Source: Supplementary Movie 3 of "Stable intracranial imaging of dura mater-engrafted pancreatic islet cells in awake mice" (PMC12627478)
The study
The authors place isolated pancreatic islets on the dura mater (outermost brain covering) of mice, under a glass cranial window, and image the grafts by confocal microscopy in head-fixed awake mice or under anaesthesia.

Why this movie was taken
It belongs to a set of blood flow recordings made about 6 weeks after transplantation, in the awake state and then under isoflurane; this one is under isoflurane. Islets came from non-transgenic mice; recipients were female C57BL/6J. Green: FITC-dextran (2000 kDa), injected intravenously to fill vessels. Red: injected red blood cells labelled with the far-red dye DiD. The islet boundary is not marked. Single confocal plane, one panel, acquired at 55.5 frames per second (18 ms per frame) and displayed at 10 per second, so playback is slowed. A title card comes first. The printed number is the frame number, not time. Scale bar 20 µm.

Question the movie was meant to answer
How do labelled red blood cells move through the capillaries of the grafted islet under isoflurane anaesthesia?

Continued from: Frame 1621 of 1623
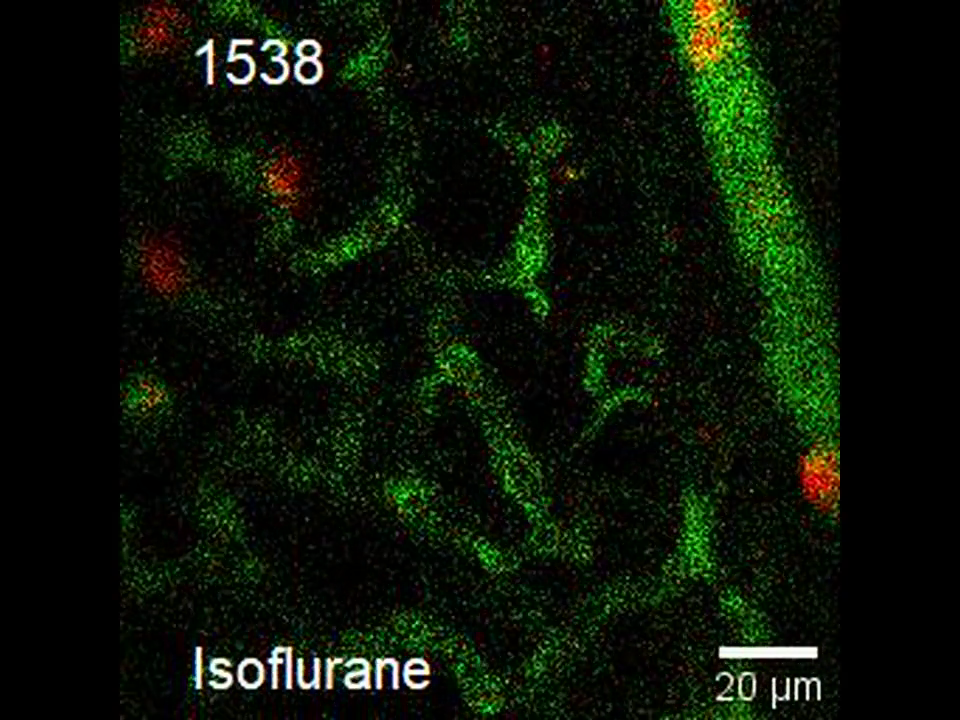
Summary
The grafted islet has a perfused capillary network: FITC-dextran fills winding lumens about 3.5–8 µm wide, lying among dark spaces probably occupied by endocrine cells. From the start of the recording (frame 85), plasma and red cells share these lumens. DiD-labelled cells deform to pass through, sometimes displacing nearly all the dextran, and usually clear a given spot within 50–110 ms. Several routes keep one direction. By 4 s (frame 313) cells ran down the stem of the Y-shaped capillary into its side arm, and probably down the oblique capillary. That capillary also seems to supply the fork stem through an out-of-focus link (about 14 s, frame 845). The bend above it probably divides flow between two legs (about 18–24 s). A cell was followed through the small loop and out along its stalk (about 17 s, before frame 1129). Late on (about 27 s), cells probably ran through the V-shaped capillary toward the fork. A neighbouring vessel about 13 µm wide carried cells faster, about 1.8 mm/s, away from the fork, and probably feeds the small loop. The network stayed open without visible lasting dilation, closure or stasis through the final view at about 28 s (frame 1621).

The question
Largely answered for this field. Under isoflurane, labelled red cells travel singly or in short groups through many branches, spaced irregularly among unlabelled cells and plasma. Most capillary steps are roughly 0.1–0.5 mm/s in projection; the arched capillary may reach about 0.8–0.9 mm/s. Directions rest on repeated, ordered sightings: the Y route before frame 313, the link to the fork at frame 845, the loop before frame 1129, the dividing bend before frames 1129 and 1397, and the V before frame 1621. One signal lingered for at least 216 ms before frame 1397. Speeds remain approximate because identity between views is inferred and cells leave the single plane. The boundary is unmarked here, but the companion backscatter version of the recording puts the wide vessel in different tissue beside the capillary-rich zone. This movie alone cannot show whether isoflurane changed flow, and the awake movies show a different field.

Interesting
First, the whole field jerks sideways by about 2–4 µm every 0.68 s (about 89 per minute) and returns. No comparable movement appears in an awake recording. This is probably breathing under anaesthesia; recording respiration alongside would test it. It does not explain the dextran flicker in the small loop's feeding limb, where the gaps travel with the flow and probably mark unlabelled red cells.

Second, a tiny spot beside the Y-shaped capillary persists throughout, moves with the tissue and shows in both detection channels, as do several fainter fixed spots. That favours autofluorescent pigment over DiD debris alone, but a macrophage holding either remains possible. Imaging before dye injection, then staining for macrophages, would separate these.

Third, the wide vessel may be a feeder. Several labelled cells first appeared as soft signals at its edge, then sharpened in the capillary leading to the small loop. An unseen vessel above or below it could do the same. A depth stack around that edge, plus smooth-muscle labelling, would decide.

